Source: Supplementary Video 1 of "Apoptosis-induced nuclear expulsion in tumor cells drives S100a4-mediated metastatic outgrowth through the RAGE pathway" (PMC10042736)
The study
The authors treat cultured cancer cells with various cell death-inducing reagents, film them live and follow their chromatin, asking what becomes of the chromatin of dying tumour cells and whether it affects neighbouring live cells.

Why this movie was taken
It is part of the first description of how cells respond to these reagents. The cells are 4T1 mouse mammary tumour cells expressing H2B-GFP (green), a histone fusion that marks chromatin. They are serum-starved and treated with the calcium ionophore A23187; the dose used for this movie is not given. It is a single panel, with green fluorescence over a grey transmitted-light image. The file has 60 frames. The printed clock runs from 00:00 to 09:50; its units are not stated (hours:minutes or minutes:seconds), nor is the moment of ionophore addition relative to 00:00. Scale bar 20 µm.

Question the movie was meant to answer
What happens to the chromatin and to the overall appearance of each cell during ionophore treatment, when, and do all cells behave alike?

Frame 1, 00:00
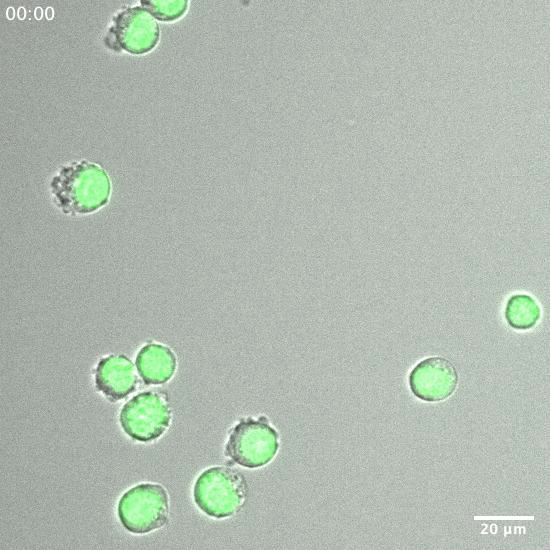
These are 4T1 mammary tumour cells, normally adherent and spread, seen here as isolated spheres and small clusters. Histone H2B-GFP marks the chromatin, while transmitted light shows the cell body and surface. A living cell holds cytosolic calcium near 100 nM, about ten-thousand-fold below the outside. A23187 carries calcium across membranes and collapses that gradient, which can overload mitochondria and, in neutrophils, activates calpain and PAD4, the enzyme that citrullinates histones; together they break down the lamina and loosen chromatin [PMC6817590]. The movie asks which fate follows: apoptotic condensation and fragmentation, or swelling, rupture and chromatin release.

At this point every cell still confines its chromatin. H2B-GFP fills a large, rounded, often off-centre nucleus, without condensed fragments and with no signal spread outside the cells; the signal is near the display maximum, so finer chromatin texture cannot be judged. Crisp, refractile edges suggest that the plasma membranes are largely intact, though no permeability dye tests this. The cells already differ: several carry clustered blebs or a rough surface, often over the cytoplasm-rich side, others are smooth, and one is distinctly small and compact. The blebs could be an early calcium effect on the actin cortex, but detachment or serum starvation could also produce rounding and blebbing, and the time of ionophore addition is unknown.

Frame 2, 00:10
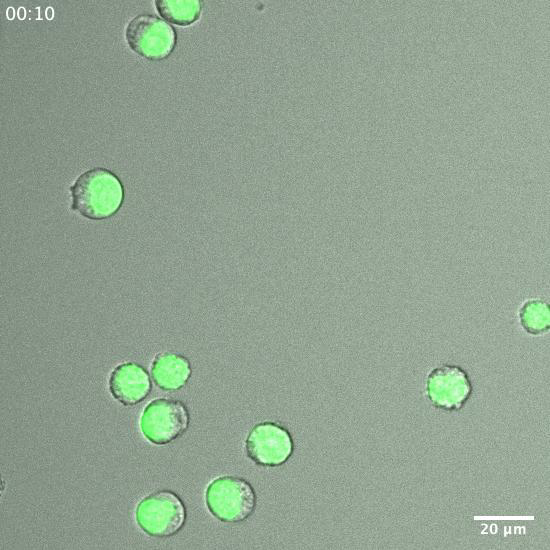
The cells are remodelling their surfaces while leaving their chromatin untouched. The heavily blebbed solitary cell has lost most of its protrusions, keeping only a small tuft on its cytoplasmic side, and the blebbed cells in the lower groups have also become smoother. Meanwhile the formerly smooth cell standing apart from them now has a scalloped margin. The smooth and blebbed classes I noted at the start are therefore passing states, not yet separate fates.

In other cells, blebs form where the membrane lifts off the actin cortex, and they retract when actin and myosin reassemble beneath it. Retraction here would suggest that these cells still have ATP and a working cortex, so probably not terminal damage, although a slight focus change may exaggerate the smoothing.

H2B-GFP still fills rounded nuclei, without condensation, fragmentation or escape. Several cells show a clearer cytoplasmic crescent beside the nucleus, which could reflect the cells rolling or the focus change rather than nuclear shrinkage.

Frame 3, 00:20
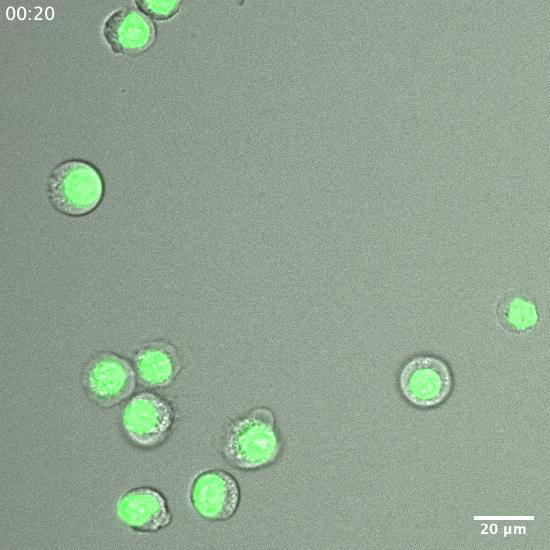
Several cells now appear to be swelling, while their chromatin stays confined. The previously scalloped solitary cell has become a smooth, larger sphere, roughly 15 to 17 µm across, with a clear cytoplasmic ring around a visibly smaller nucleus. Two of the clustered trio and the small compact cell have also widened into pale, low-contrast outlines. Probably calcium overload is impairing ion pumping, so salt and water enter and dilute the cytoplasm. Focus change or early spreading could contribute to the paler edges.

The smoothing I read as active bleb retraction may instead be swelling that pulls surface folds flat, so it is weaker evidence of health.

Responses diverge: one cell has pushed out a large, clear bleb, apparently free of granules, as pressure lifts membrane off the cortex; another bulges beside its nucleus; a neighbour barely changes. H2B-GFP remains nuclear, more compact and irregular in some cells, but without fragmentation or release.

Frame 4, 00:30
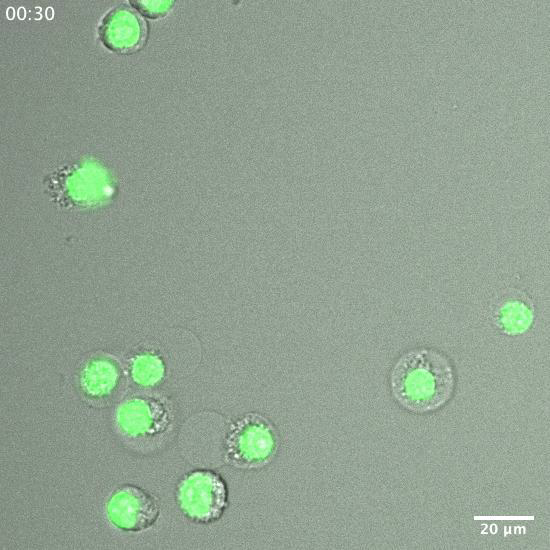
One cell has now ruptured and is letting its chromatin out, while most others are ballooning around confined nuclei. In the isolated, previously crisp-edged sphere, the smooth outline has gone and the cytoplasm has collapsed into a granular remnant. Its H2B-GFP has spread into a wider mass with a diffuse edge, suggesting that both the plasma membrane and nuclear envelope failed within one frame interval. Calpain cleavage of lamins or histone citrullination could help loosen the chromatin, but neither is tested here.

Swelling now explains the earlier pale outlines better than spreading. Two cells have very large, clear blebs; in one of them the small bleb of 00:20 has gone and a far larger one, more than 20 µm wide, stands elsewhere on the surface, so the membrane keeps detaching at new sites. Another cell bulges beneath its nucleus, and the solitary clear-ringed cell has grown to about 21 µm across. The blebs lack visible granules and H2B-GFP, so they are probably dilute cytosol under detached membrane. The large-blebbed cell's nucleus narrows by about 1 µm as the cell swells, perhaps from ionic compaction of chromatin, but most nuclei keep their size and none fragments as in apoptosis. The lowest pair remains compact, so timing differs between cells.

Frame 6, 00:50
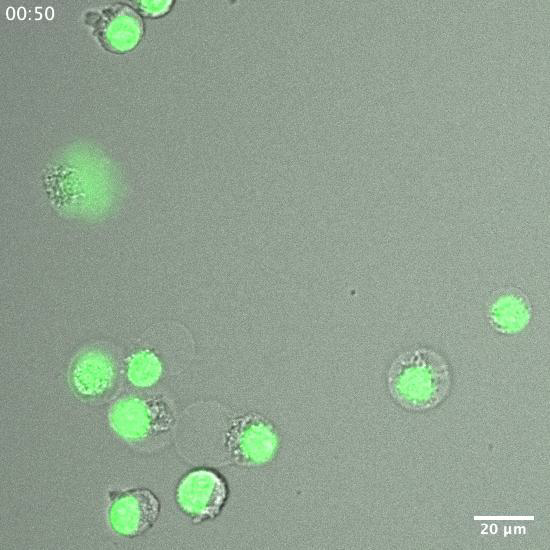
The ruptured cell's chromatin is unpacking rather than merely spilling: its H2B-GFP mass grows from about 17 to 27 µm and dims into a soft-edged cloud, first gradually and then more sharply. The cloud still clings to the granular remnant, so it is probably an expanding, connected chromatin gel. Citrullination, nuclease nicking or histone loss could loosen it, and drifting out of focus may exaggerate its spread.

Cells that swelled but have not visibly burst may be entering an earlier nuclear stage. The solitary clear-ringed cell stops growing while its nucleus widens by about 2 µm, reversing its slight earlier compaction, and the nuclei of the small compact cell and two of the trio widen by 1 to 2 µm. The leftmost trio nucleus also turns hazy at its edge, with granular organelles clustering over it. Probably water enters these nuclei or their chromatin loosens.

Less swollen cells lag: the upper cell abruptly extends a bleb cluster and the lowest pair roughens, while their chromatin stays confined. No nucleus shows apoptotic fragmentation.

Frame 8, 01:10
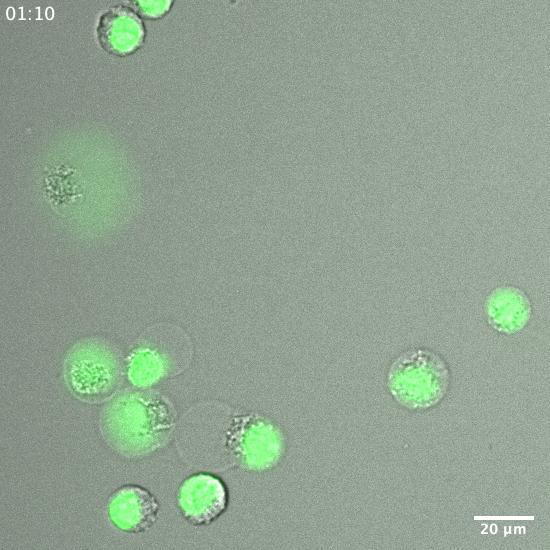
Several swollen cells are now losing nuclear confinement while a cell outline still surrounds the H2B-GFP. In the lower trio cell, a nucleus about 15 µm wide loosens and then spreads through most of a roughly 25 µm sphere. In the leftmost cell H2B-GFP grades smoothly outward past a cluster of granular organelles, and the third, last to change, sends haze into the base of its clear bleb. The small compact cell, which swelled only a little, lets its H2B-GFP reach nearly to its 14 to 15 µm outline. The nuclear envelope has therefore probably failed before the plasma membrane tore open, although a visible outline does not prove the membrane is sealed. In neutrophils making extracellular traps, chromatin likewise swells to fill the cell before the plasma membrane breaks [PMC6138659]. The haze could be decondensing chromatin or H2B-GFP shed from DNA.

This refines my view of the first ruptured cell: its two barriers may have failed in sequence, too fast to resolve. Without an outline to contain it, its cloud widens to about 36 µm and dims.

The other large-blebbed cell's nucleus enlarges, but its bleb stays empty. The upper cell withdraws its blebs and the lowest pair keeps compact nuclei, so these cells still lag.

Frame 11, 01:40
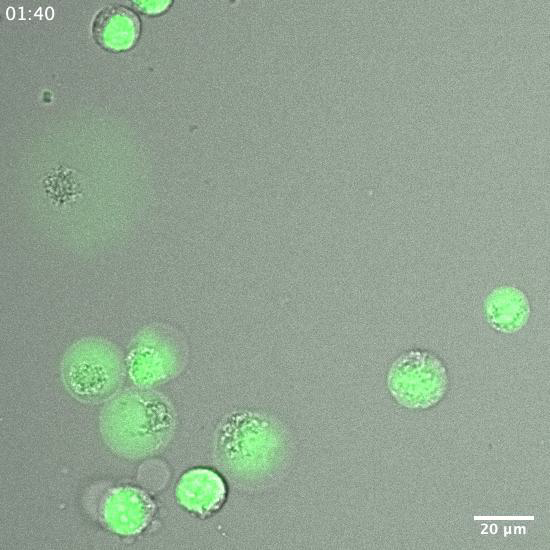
The barriers do not fail in one fixed order. In the large-blebbed cell, the clear bleb vanishes between 01:20 and 01:30 just as the nucleus loses its edge, and by 01:40 H2B-GFP forms a haze over 20 µm wide. The bleb may have burst, but a faint rim around the cell leaves another possibility: the cortex gave way and bleb and body merged into one swollen sphere.

Chromatin in the third trio cell creeps gradually into its bleb. Its two neighbours become more evenly filled yet stay within their outlines, so the remaining envelope probably still holds back chromatin. The solitary clear-ringed cell follows, with H2B-GFP now filling most of its unchanged outline. The first cell's unconfined cloud reaches about 45 µm and nearly fades, consistent with dilution.

One lowest cell suddenly blebs all over at 01:20, then keeps fewer, larger clear blebs. Its nucleus remains confined and rounded. A few bright foci lie over it, but they also appear in transmitted light, so they may be refractile inclusions rather than chromatin, and they do not indicate apoptotic fragments. Its partner and the upper cell still lag.

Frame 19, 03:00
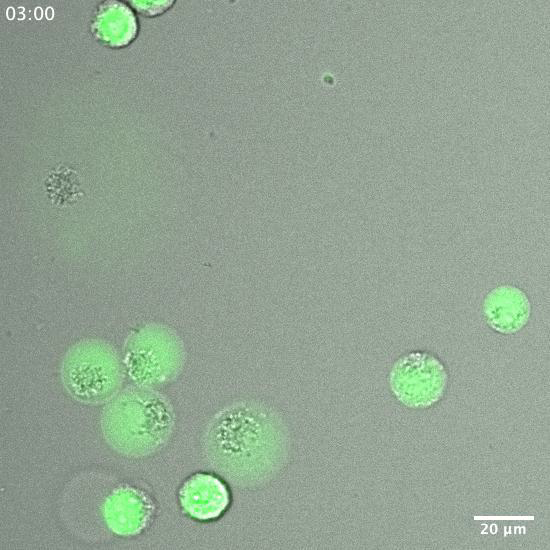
Nuclear escape is now running to completion inside cell outlines, and then it stalls. In the third trio cell, H2B-GFP advances through the clear bleb until about 02:20 and then evenly fills one sphere, leaving the granular organelles clustered at its base. Its two neighbours barely change, so decondensed chromatin can sit at a plateau, probably because the remaining envelope limits further expansion.

In the large-blebbed cell, H2B-GFP spreads to nearly 30 µm, mostly filling the faint rim seen earlier. Bleb and body merging now seems likelier than a burst, though the soft edge could mean leakage. The first cell's unconfined cloud keeps fading while its granules stay put.

In the lowest blebbed cell, one bleb shrinks away by about 02:20 as another balloons to about 22 µm. Fluid may have drained between them, since smaller blebs need more pressure to stay inflated. Its nucleus holds. Its partner and the upper cell develop rougher margins, still with confined chromatin.

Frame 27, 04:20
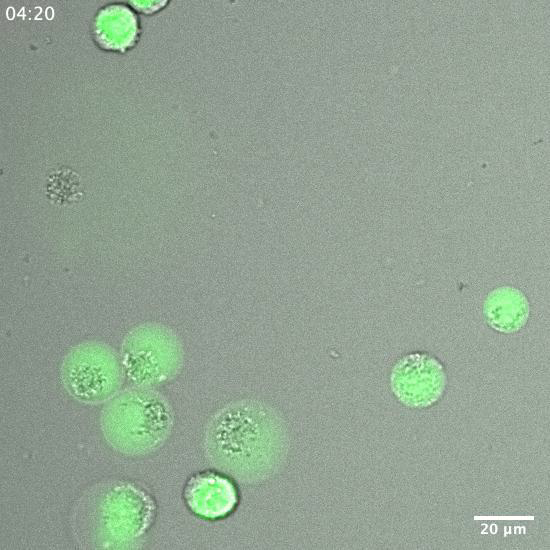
The lowest blebbed cell now loses nuclear confinement, adding a late case to the sequence of swelling followed by chromatin escape. It held a compact nucleus beside its ballooned bleb until 03:30. By 03:40 H2B-GFP emerges from one side of the still-compact nucleus, and by 04:20 the nucleus has softened into a broad haze reaching the edge of the field. The one-sided start suggests a local breach of the nuclear envelope, perhaps where the lamina was weakest, followed by decondensation. The bleb's outline persists, slightly smaller and partly filled, but whether chromatin is also leaving the cell is hidden beyond the field.

The other opened cells hold their plateau. The merged large-blebbed cell stays near 28 µm without evident dimming, which weakens the leakage reading. The first cell's unconfined cloud is almost lost in background.

The lowest cell's partner and the upper cell keep reshaping rough margins around confined chromatin. Ballooning again precedes nuclear opening, but with a variable delay.

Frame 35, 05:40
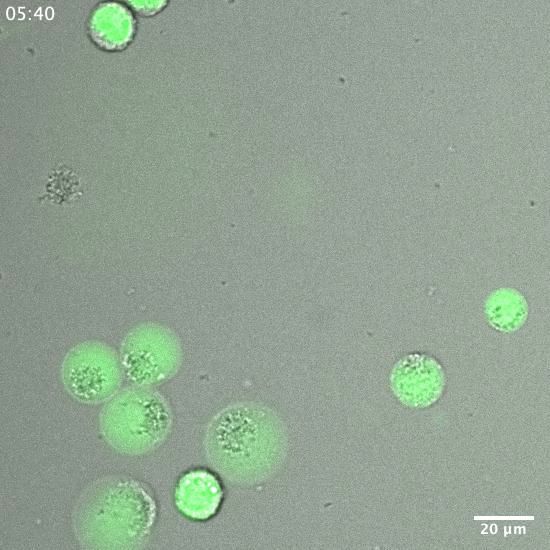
The lowest ballooned cell now completes its nuclear opening without visibly bursting. Its H2B-GFP moves from the softened nucleus into the bleb, mostly by 05:30, and dims as it evens out inside an outline that stays about 28 µm wide. Granular organelles remain against the opposite side, as in the third trio cell. Loosened chromatin or freed histone has probably expanded until the remaining envelope stopped it, although part of this cell still lies outside the field.

Its partner loses the clear, rough-edged cytoplasmic crescent around 04:50 to 05:00 and becomes a smooth, compact sphere. It also shifts by a few micrometres, so it may simply have rolled its nucleus into view; H2B-GFP stays confined. The small bright bodies over its nucleus shine in transmitted light, so they are probably refractile vesicles or droplets rather than chromatin. The upper cell likewise holds its chromatin.

The other opened cells remain at their plateau. Faint H2B-GFP-like patches appear in the medium and move between frames, perhaps drifting chromatin, but their source is not visible.

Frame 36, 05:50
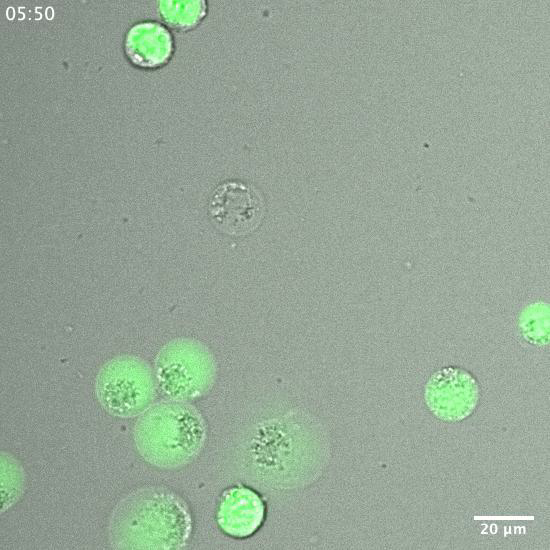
The merged large-blebbed cell now ends its plateau and begins releasing chromatin. Its H2B-GFP, held near 28 µm for many frames, spreads within one interval into a fainter cloud at least 35 µm across, with haze beyond the former rim, which has become indistinct. Its granules stay clumped. The sudden change suggests that the remaining envelope was restraining already loosened chromatin and has now failed, probably after prolonged stretching or calcium-activated proteolysis. The plateau can therefore be a delay before rupture.

The attached cells shift together by about 13 µm, so this is stage or sample movement, not migration. The first ruptured cell's compact granular remnant, still in place at 05:40, has vanished along with the last of its cloud, even where the shift should have carried it. The medium was therefore probably disturbed too, sweeping away this weakly anchored remnant, and the same jolt could have triggered the new rupture. A ghost about 18 µm wide, with a ring of granules, a smooth faint rim and almost no H2B-GFP, now appears. Its rim sets it apart from the rimless remnant, so it is probably another emptied cell that drifted in, though this is not certain.

The trio and lowest ballooned cell still hold their H2B-GFP, while the lowest partner and upper cell keep confined nuclei.

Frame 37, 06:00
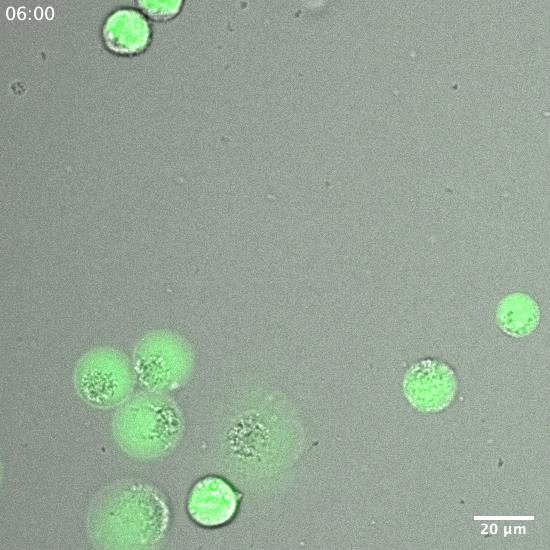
The cell that lost its restraint at 05:50 keeps dispersing its chromatin, while the other opened cells hold theirs. Around its still-clumped granules, the H2B-GFP cloud reaches about 40 µm along its longest axis, consistent with loosened chromatin spreading once its envelope no longer contains it. Its partial persistence suggests a loose gel rather than freely diffusing histone.

The field moves most of the way back, by about 8 µm, and the trio keeps its size, H2B-GFP filling and granule positions. Most plateau cells have thus survived both movements, so disturbance alone does not break every envelope, but it could still have tipped one that was already close to failing. The granular ghost has left the field, so it was floating freely, and the first cell's remnant has not returned, consistent with its having been swept away.

The lowest partner extends a small pointed protrusion but keeps a crisp edge and confined chromatin. The upper cell's nucleus also remains confined, so these two still lag.

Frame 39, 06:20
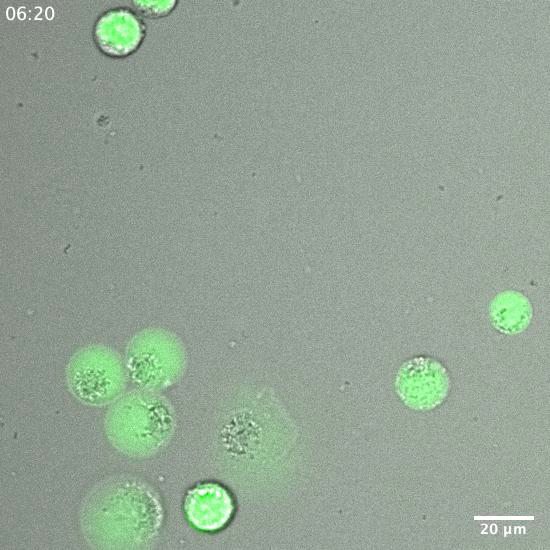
The ruptured cell's chromatin now spreads only slowly, after the fast release at 05:50. Its H2B-GFP has scarcely dimmed since 06:00 and extends unevenly, mostly to one side of the stationary granule cluster, across roughly 40 µm. Free histone would be expected to disperse faster, so this supports a loose, connected gel. A thin, creased line now stands out within the haze, with signal on both sides. It is probably slack, torn plasma membrane or cortex: a remnant may persist, but it no longer contains the chromatin.

The trio, the solitary opened cells and the lowest ballooned cell keep their sizes and even filling, so their restraint still holds.

The lowest partner behaves differently. Its surface shows several small points by 06:10 and is nearly smooth by 06:20, while the cell moves a few micrometres independently of its neighbours. This could reflect a still-active cortex in a loosely attached cell, or simply rolling. Its chromatin and the upper cell's stay nuclear, with no apoptotic fragments.

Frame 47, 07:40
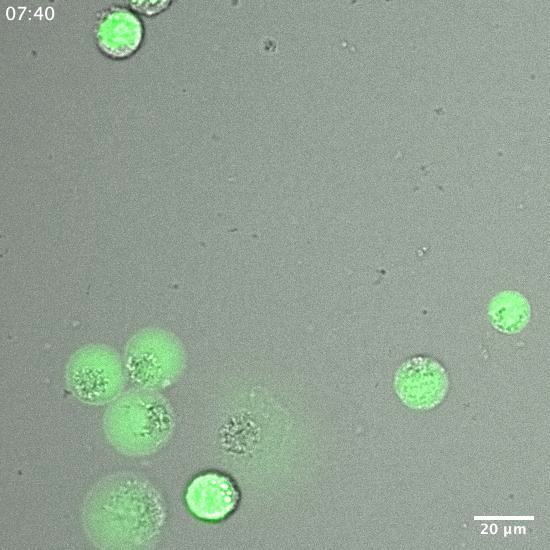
The opened cells hold their plateau while the lowest partner, still unopened, shows an altered cytoplasm. The round, refractile bodies about 1 to 2 µm wide that earlier lay over its nucleus line one side by 07:40. They could be vacuoles, perhaps dilated ER or endosomes under calcium stress, or lipid droplets or small blebs seen face-on. The cell also shifts back and forth, so rolling may reveal them rather than new formation. Its H2B-GFP stays confined, as does the upper cell's.

A detached cell, about 25 µm wide, drifts through from 06:40 to 07:10. Filled with H2B-GFP and with granules at one side, it resembles the trio, so the plateau is not unique to them and its envelope withstands drifting.

The trio, the solitary opened cells and the lowest ballooned cell keep their sizes. The ruptured cell's chromatin thins slowly around its unmoved granules, consistent with gradual dilution.

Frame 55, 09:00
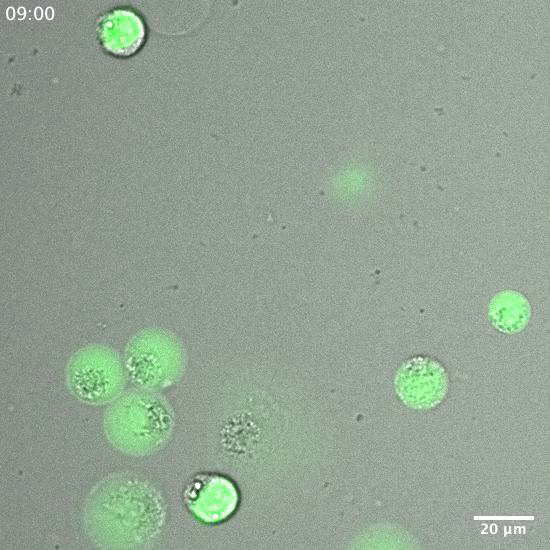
A late responder now balloons, so some cells enter the sequence hours or minutes (the clock's units are unstated) after the first. The cell touching the upper one, mostly outside the field, shows no clear bleb at 07:50, pushes out an irregular bulge at 08:00, and by 08:10 has a smooth, clear bleb around its exposed side. Growth over two frames makes true inflation likelier than an old bleb rotating into sight. Its H2B-GFP becomes broader and dimmer between 08:00 and 08:20, ringed by refractile organelles, so its nucleus is probably already swelling. The cell body then withdraws from view, and by 09:00 only a thin, H2B-GFP-free rim about 20 µm wide remains, leaving the nucleus's fate hidden.

The lowest partner is rolling: its refractile bodies travel around its edge and end in a nucleus-free cytoplasmic crescent. They are therefore probably cytoplasmic vacuoles or droplets. Its chromatin and the upper cell's remain confined.

The opened cells hold their plateau, while the ruptured cell's cloud thins further. Blurred H2B-GFP patches drift in by 08:50 and 09:00; they could be freed chromatin or opened cells floating out of focus.

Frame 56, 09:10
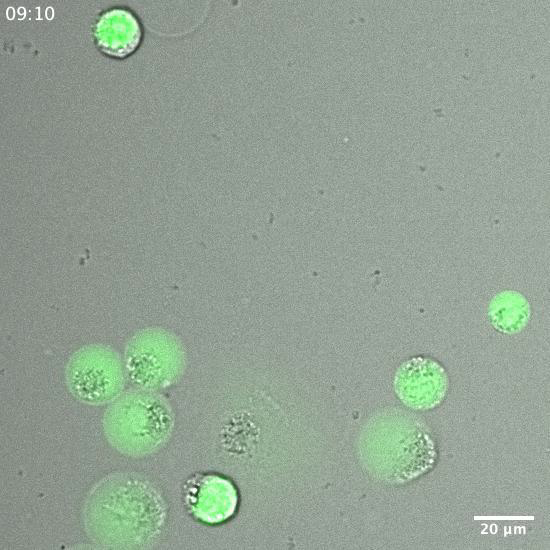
A detached cell that has already opened its nucleus now lies beside one of the solitary opened cells. It did not open here: it drifted in during the interval with its H2B-GFP already spread through a sphere about 27 µm wide, leaving granular organelles packed against one flattened, refractile side. Both blurred H2B-GFP patches seen at 09:00 are gone. The one at the field's lower edge is a likely source of this cell, which favours opened cells floating out of focus over freed chromatin for at least one patch. Like the drifter at 06:50, this cell keeps a filled, rounded outline, so the plateau recurs outside the original group and its envelope, probably plasma membrane with some cortex, survives transport.

The trio, the solitary opened cells and the lowest ballooned cell are unchanged. The ruptured cell's thin cloud persists around its granules and membrane crease. The lowest partner's refractile bodies shift again, consistent with rolling, while its chromatin and the upper cell's stay confined.

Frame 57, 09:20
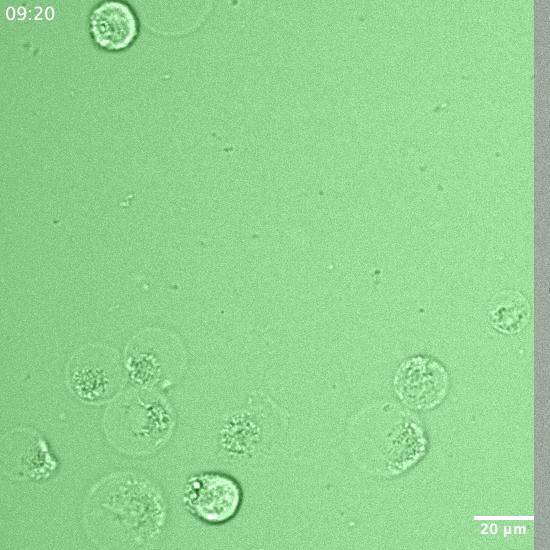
No new rupture is visible at 09:20: the trio, the solitary opened cells and the lowest ballooned cell keep their size and rounded outlines. Chromatin cannot be followed here, because the H2B-GFP channel is almost uniform across cells and medium, probably an acquisition or display fault rather than mass chromatin release.

Transmitted light alone still separates two states. The opened cells are thin, pale rims around nearly clear interiors, with granular organelles packed to one side, so their contents must be close to the medium in refractive index. Probably water entry, and perhaps protein leakage, has diluted their cytoplasm. The upper cell and the lowest partner keep dark, sharply refractile edges, consistent with denser contents and a membrane that still holds them.

The ruptured cell keeps its granules and a slack, curved membrane remnant beside them. Another cell has drifted in beside the trio, with a pale rim and one-sided granules like the opened drifters, but its chromatin state is unreadable.

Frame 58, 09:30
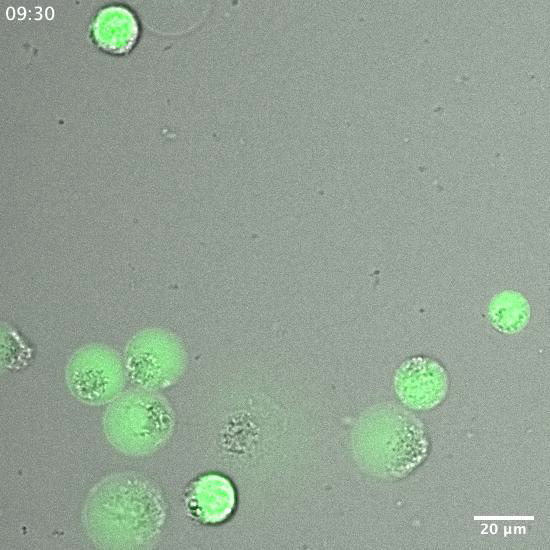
The opened cells still hold their loosened chromatin, and nothing new has ruptured. H2B-GFP is again readable and fills the trio, the solitary opened cells and the lowest ballooned cell much as before. Released chromatin could not regather within one interval, so the uniform signal at 09:20 was indeed an imaging fault.

The drifter whose chromatin was unreadable probably also belongs to the opened class: what looks like the same cell, now almost 40 µm away and cut by the field edge, has H2B-GFP through its visible part and granules against one side. The trio did not move with it, so it is floating free, and its envelope still confines chromatin.

The late ballooner's exposed bleb contains no visible H2B-GFP, so swelling has not yet led to visible filling there. The lowest partner and the upper cell keep bright, confined chromatin. The ruptured cell's thin cloud remains, spread mainly to one side of its granules, consistent with slow dispersal of a loose gel.

